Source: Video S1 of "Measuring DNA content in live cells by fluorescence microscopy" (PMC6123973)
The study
The authors describe a way to measure DNA content in living cells by adding the DNA dye Hoechst 33342 only near the end of a time-lapse and measuring each nucleus's integrated fluorescence with a MATLAB program (ProcessDNA). The cells are NCI-H322 human bronchioalveolar carcinoma cells expressing histone H2B-GFP; the line used for the division experiments also overexpresses YWHAG (14-3-3γ) and contains diploid and polyploid cells. The caption does not say which line this is, but it is probably that one.

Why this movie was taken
To show the whole procedure on one field. Single panel: time-lapse frames show differential interference contrast (grey) with H2B-GFP (green, chromatin); the joined-on Hoechst image shows DNA in blue, with program labels for cell number (red) and DNA content (green, program units). Wide-field, 20× air objective. The printed clock runs from 0 to about 375 min; over 76 frames this suggests about 5 min per frame, although the text says 3 min. Printed scale bar 10 µm.

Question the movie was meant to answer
How do the nuclei and chromosomes of individual cells behave over time, and what DNA content is measured for those cells at the end?

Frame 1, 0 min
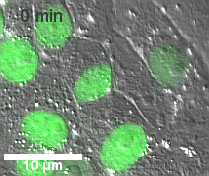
These are human bronchioalveolar carcinoma cells growing as a flat, attached sheet, each carrying its genome in chromatin marked by H2B-GFP, a histone built into nucleosomes. In a cycling cell, DNA doubles during S phase while chromatin stays decondensed; in mitosis it condenses into chromosomes that are normally shared equally between two daughters. Unequal segregation makes cells aneuploid; failed cytokinesis, or copying the genome again without dividing, makes them polyploid. In H322 cells overexpressing 14-3-3γ, that last route, endoreduplication, was the one found, and the polyploid cells kept a single nucleus (PMC5755723), so any polyploid member here could look ordinary. The experiment follows each nucleus through time, then adds Hoechst near the end to measure its DNA, since the dye and its short-wavelength excitation can themselves damage DNA and disturb the cycle (PMC5962532).

At the start, every clearly visible cell is in interphase: the nuclei are smooth-edged ovals filled with dispersed H2B-GFP, with faint darker patches that are probably nucleoli, and none shows condensed chromosomes. Thin ridges mark the cell borders, and granules, probably vesicles or lipid droplets, cluster around several nuclei. One right-hand nucleus is much dimmer than its similarly sized neighbours, most likely because it expresses less H2B-GFP. That is why reporter brightness cannot stand in for DNA content. Nor can this frame separate G1 from G2, or diploid from polyploid; nuclear area is only a hint.

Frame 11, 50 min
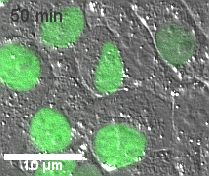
The cells are crawling and pushing past one another while their nuclei stay in interphase. The clearest case is the central cell: its nucleus goes from a tilted, blunt oval to an upright teardrop and shifts by roughly half its own length. The change builds gradually over the first 40 min and is strongest by 50 min, when a cell edge curves closely around the broad end. This suggests the cell is drawing its rear up behind the nucleus and moving toward the narrow end. Actomyosin tension, passed through cytoskeletal links to the nuclear envelope, probably deforms the nucleus, though squeezing by neighbours could do the same.

Other nuclei turn, shift or become more angular, showing that nuclear outline and area also follow mechanical load. H2B-GFP stays dispersed, without separate chromosomes, so the teardrop is not an early mitotic figure. The modest dimming of several nuclei probably reflects bleaching or focus, not DNA loss.

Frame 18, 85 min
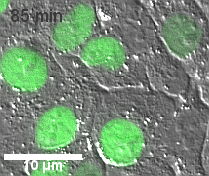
The central cell is moving its nucleus through its own cytoplasm, bending it on the way. The narrow end leads: by 60 min the teardrop has become a waisted rod, and by 70-75 min the front has swung toward the upper-left neighbour, making an elbow. The trailing part then draws in, leaving a compact bean lying crosswise by 85 min. The cell edge that hugged its broad end has barely followed, so my earlier idea of the rear being drawn up behind the nucleus is weakened. Local pulling by dynein on microtubules or by actomyosin through nuclear-envelope linkers could bend it this way, as could a stiff obstacle in its path.

H2B-GFP stays continuous and dispersed throughout, so this is neither mitosis nor nuclear splitting. The neighbouring nucleus also elongates and gains a shallow indentation, while the angular lower-right nucleus rounds up by 80-85 min, probably as load on it eases. These interphase nuclei are therefore pliable and can at least partly recover their shape within tens of minutes.

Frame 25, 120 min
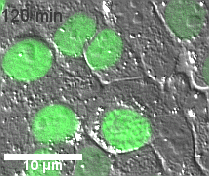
The lower-right cell has probably entered prophase. Its H2B-GFP is still nearly even at 85-95 min, but turns coarse by about 110 min and forms distinct clumps and short strands by 120 min. Condensin, acting as mitotic kinase activity rises, would compact the chromatin this way. The nucleus keeps a sharp, smooth outline, so the envelope is probably still intact. A focus shift could sharpen the texture, but the nucleus next to it stays smooth. If this is prophase, its DNA has already replicated, though its ploidy remains unknown. Granules also collect around this nucleus, and the cell edge beneath it stays bright and steep; the cell may be starting to round up, but it has not yet done so.

The central nucleus loses its bean-shaped dent by about 110 min and becomes an upright oval, while its upper-left neighbour shortens and fills out. Their chromatin stays dispersed, supporting reversible mechanical bending during interphase.

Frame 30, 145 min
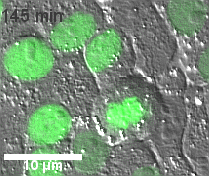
The lower-right cell has entered mitosis, confirming prophase, and is gathering its chromosomes toward a metaphase plate. At 125 min the smooth nuclear outline gives way to a lobed one, with H2B-GFP-marked chromosomes bulging past the old boundary, so the envelope has probably broken down. By 130 min the chromosomes form an irregular horseshoe with protruding arms, and by 135 min they surround a small clear centre. In other human cells, early prometaphase chromosomes often form such a ring around the growing spindle. Microtubule capture at kinetochores and motor forces then probably draw them into the compact, oblique block seen at 140-145 min.

The block is still broad and uneven, and faint signal outside it at 140 min may be late-aligning chromosomes; a tilted plate or a large chromosome set could also explain its width. H2B-GFP brightens because chromatin is packed more tightly, not because DNA is added. A steep, arched margin now surrounds the cell's upper side, supporting mitotic rounding. No sister separation is visible, and neighbouring nuclei remain in interphase.

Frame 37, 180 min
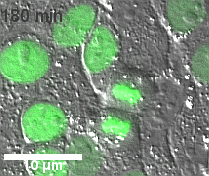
The mitotic cell has split its sister chromatids into two sets and begun dividing its cytoplasm. Until 170 min it holds its chromosomes in one ragged plate, which swings from one oblique tilt to the opposite by 160 min. Cortical dynein pulling on astral microtubules probably turns the spindle this way. A small H2B-GFP signal beside the plate at 150 min is probably a late-aligning chromosome; it is no longer distinct afterward.

Anaphase starts between 170 and 175 min, a fast switch that in other cells follows checkpoint release, APC/C activation and separase cutting cohesin. At 175 min chromatin still links the two sets on one side, probably as trailing arms or a lagging chromosome, but no link is visible at 180 min. By then the sets are farther apart, and a cleft between them suggests furrow ingression; complete separation is not yet shown.

The two chromatin masses look similar in size, consistent with bipolar segregation, but this does not establish equal DNA content or ploidy. Most granules lie beside the lower set, so cytoplasmic contents may be inherited unevenly.

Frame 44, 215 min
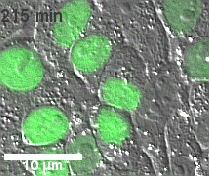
The divided cell is leaving mitosis: its two daughters are rebuilding interphase nuclei and flattening back into the sheet. By 185 min a steep margin separates the upper daughter from its sister, supporting furrow ingression, and by 200 min this has thinned to a low border as the daughters spread. Abscission of any remaining bridge cannot be judged here.

The H2B-GFP masses stay compact until 190 min, then swell and dim between 190 and 200 min. Falling Cdk1 activity and phosphatase action probably let chromatin loosen inside newly sealed envelopes, while nuclear import inflates them. The dimming mainly reflects dilution of the same histones over a larger area. The upper nucleus expands slightly ahead of the lower, which is still denser at 200 min. At 215 min both remain smaller and more ragged than their interphase neighbours, so rebuilding is unfinished. Each daughter shows one main nucleus, with no clear micronucleus, but equal DNA shares remain unproven.

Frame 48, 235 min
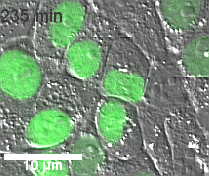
The two daughters are settling into interphase as separate, attached cells. Their nuclei are now being reshaped more than enlarged: the ragged outlines smooth out, H2B-GFP stays spread without visible chromosomes, and area changes little, so the fast post-mitotic swelling has slowed. The upper nucleus becomes a blunt block against the border with its sister. The lower narrows from a near-round mass into an upright teardrop along one side of its cell. New envelopes, still building their lamina, are probably easily moulded by the cytoskeleton and cell margins.

A sharp border separates the sisters by 230-235 min, and each nucleus lies off-centre with spread cytoplasm beside it. The lower daughter's granules move from below its nucleus to one flank, where a shallow dent appears by 235 min. Microtubule motors may be gathering vesicles near a centrosome there, but the granules' identity is unknown. The upper daughter has far fewer granules, supporting uneven inheritance.

The central neighbour also rounds up its nucleus again, without condensing its chromatin.

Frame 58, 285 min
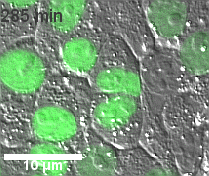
The daughters are now in early interphase, so this interval is about positioning rather than growth: both nuclei change shape at nearly constant area, and H2B-GFP stays dispersed. The upper nucleus broadens from a block into a slab reaching across its cell; its lower face is shallowly concave around the tip of its sister at 245-255 min, then nearly flat by 285 min. The lower one loses its teardrop shape and dent by about 260 min, rounds, then becomes a tilted oval pressed up toward its sister.

The lower daughter's granules shift from the nuclear flank to below the nucleus, the same direction its long axis turns, so nucleus and surrounding cytoplasm probably swivel together, driven by dynein or actin flow. This weakens my idea of a stable gathering at a centrosome. By 285 min part of the border between the sisters is hidden where the nuclei crowd it, but the rest is still a clear line, so the daughters have probably not fused.

The lower daughter's far margin draws in toward its sister by about the distance its nucleus moves, so this cell is shortening along the pair's axis, either by its own contraction or because neighbours crowd it. The lower-left interphase nucleus turns briefly upright at 260 min, lies crosswise again by 270 min, then becomes blockier, without condensing: again reversible mechanical load.

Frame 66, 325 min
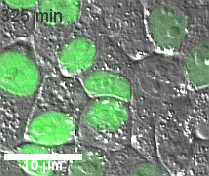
The two daughters are still separate cells, now pressing against each other. Their border, partly hidden at 285 min, can be followed across the pair again by 295-300 min, so nuclear crowding had only covered it and re-fusion of the sisters is unlikely. Between about 310 and 325 min it arches into the upper daughter, whose nucleus takes the same curve on its lower face. The lower daughter, with a rounder outline, probably pushes harder there through cortical tension or pressure; neighbours squeezing the pair could also do this. Its own nucleus is briefly pointed at 300-305 min, then an even oval by 325 min, with most granules still below it.

Both nuclei keep dispersed H2B-GFP and nearly constant area, as expected in early G1. The central nucleus gains a waist around 305 min and loses it by 320 min, again bending reversibly.

To their right, a large nucleus with no obvious H2B-GFP becomes easier to see. It probably expresses little reporter; Hoechst could still report its DNA.

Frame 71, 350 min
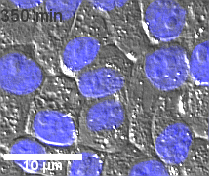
The readout now switches from the H2B-GFP reporter to DNA itself. From 335 min Hoechst, a permeant dye that binds the minor groove of AT-rich DNA, marks every visible nucleus; H2B-GFP is simply no longer displayed. The large nucleus without visible reporter is clearly stained, as is another to its lower right, and the dim-reporter nuclei now resemble their neighbours. This confirms that reporter brightness reflected expression, not DNA content. Dye is still entering: most nuclei brighten between 335 and 350 min, the large one by about two-thirds, the daughters and the left-hand nuclei by roughly a quarter to a half, the lower-right one only slightly. At 335 min the large nucleus is no fainter than the daughters, so its faintness says little about its DNA. Its size could mean G2 or polyploidy, but only integrated Hoechst can test that.

Both daughters carry one stained interphase nucleus of broadly similar size; equal DNA is plausible, but unmeasured. The upper nucleus loses its concave lower face by about 330 min and bulges there from 340 min, so the push from its sister has probably eased. Because this began before dye is visible, Hoechst is an unlikely cause. The lower nucleus becomes blockier. Cells therefore keep moving and reshaping after dye addition, with no mitosis visible.

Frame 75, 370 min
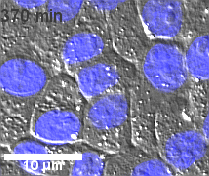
The cells stay in interphase and keep remodelling their nuclei with Hoechst bound. The lower-left cell shows this best: its blocky nucleus rounds up by 365 min, then flattens within about 5 min into a broad oval along the cell's lower border. Such a fast, smooth change, with no condensed chromosomes, again points to shifting cytoskeletal or neighbour load. A cluster of granules gathers at the nucleus's lower flank, perhaps carried by motors or swept along by cytoplasmic flow.

The upper daughter draws its slab-like nucleus into a shorter, blunter one, while the lower daughter's becomes a tilted oval pressed up toward its sister. Farther right, a neighbour's nucleus turns crosswise as it moves outward.

Hoechst staining still rises, but more slowly: most nuclei gain roughly 5-25% between 350 and 370 min, less than in the 15 min before. Dye binding is probably approaching equilibrium without clearly having reached it; many nuclei are now at the display's maximum, which hides part of any rise and any difference between them. Because nuclear outline and area vary without DNA synthesis being implied, DNA content must come from fluorescence summed over each whole nucleus; none has been reported yet.

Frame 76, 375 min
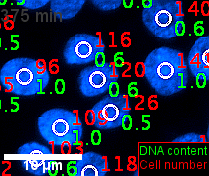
The two daughters now have a DNA readout that fits near-equal inheritance: the upper (cell 120) measures 0.6 and the lower (126) 0.5 in program units. Their summed dye signal in the image differs by less than about 10%, so much of the 0.1 gap may be rounding; overlap, printed labels or a small aneuploidy cannot be excluded. About 200 min after anaphase onset, both are probably in G1. Their sum, 1.1, estimates the mother's replicated genome, the way dividing H322 cells were assigned a ploidy in an earlier study (PMC5755723).

The field's readable values fall into two classes: the central cell (116), like 103 and 140, has 0.6, while the lower-left cell (109), a left-hand neighbour (96) and the large nucleus without visible reporter (141) have 1.0, close to the mother's level. They could be in G2 at the daughters' ploidy, or in G1 with a doubled genome; 14-3-3γ-overexpressing H322 cells can double their DNA without mitosis (PMC5755723). All have been in interphase whenever visible, so their history cannot decide. If 0.5-0.6 is the diploid G1 level, the mother was a diploid G2 cell, but no calibration is shown.

Cell 140's nucleus is nearly as large as cell 109's yet measures 0.6, so area is a poor guide to DNA content. Cell 109's nucleus has also partly rounded up again.

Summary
These bronchioalveolar carcinoma cells carry their DNA in H2B-GFP-marked chromatin, crawl within a sheet, and pass replicated genomes to daughters through mitosis. Interphase nuclei proved soft: the central one went from oval to teardrop to bent rod by about 75 min and back to an oval by 120 min, without condensing. The lower-right cell showed coarse prophase chromatin by 120 min, probable envelope breakdown at 125 min and a ragged, turning plate from about 140 to 170 min. It separated its sister chromatids between 170 and 175 min and was furrowing by 180 min. Chromatin loosened and nuclei swelled from 190 min; by 235 min both daughters were attached interphase cells. They then reshaped at nearly constant nuclear area, and the upper nucleus was curved along their arched border at 325 min. Hoechst marked all nuclei from 335 min, including those with no obvious reporter, and was still brightening, more slowly, at 370 min. At 375 min the daughters measured 0.6 and 0.5, probably G1 values, while several undivided cells measured 1.0.

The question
The movie answers this partly. Nuclear behaviour is clear: most cells stayed in interphase while visible, moving and reshaping their nuclei, and one divided in two, with prophase at 120 min, anaphase at 175-180 min and rebuilding nuclei at 215 min. The 375 min frame reports DNA content: 0.6 and 0.5 for the daughters (120, 126), 0.6 for cells 116, 103 and 140, and 1.0 for 96, 109 and 141. The twofold classes and matched daughters support the method. The mother's DNA was not measured directly, but her daughters' sum, 1.1, places her near the 1.0 class. Without calibration or a complete history, 1.0 could be diploid G2 or tetraploid G1; H322 cells overexpressing 14-3-3γ can become tetraploid by endoreduplication while keeping one nucleus (PMC5755723). Some values are cropped or hidden.

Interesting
First, the central nucleus bends and recovers within tens of minutes (50-120 min) while its cell's edge barely follows. Local pulling by dynein or actomyosin could do this, or an obstacle. I am confident of the bending but not its cause. Disrupting LINC complexes, or inhibiting dynein or myosin II, with lamin A/C measured, would test it.

Second, the lower daughter receives most granules (180-235 min), which could bias metabolism or signalling between sisters. The imbalance is fairly clear; its regularity and meaning are unknown from one division. Lysosome and lipid-droplet dyes, tracked through many divisions, would identify the granules and test for bias.

Third, the sisters' border arches into the upper daughter and its nucleus follows (310-325 min, more weakly at 245-255 min), flattening by 330 min and bulging the other way from 340 min. Unequal cortical tension or pressure could explain this, as could squeezing by neighbours; I am moderately confident of a mechanical cause. Laser-cutting the junction or neighbouring borders, with myosin II imaging, would separate these.

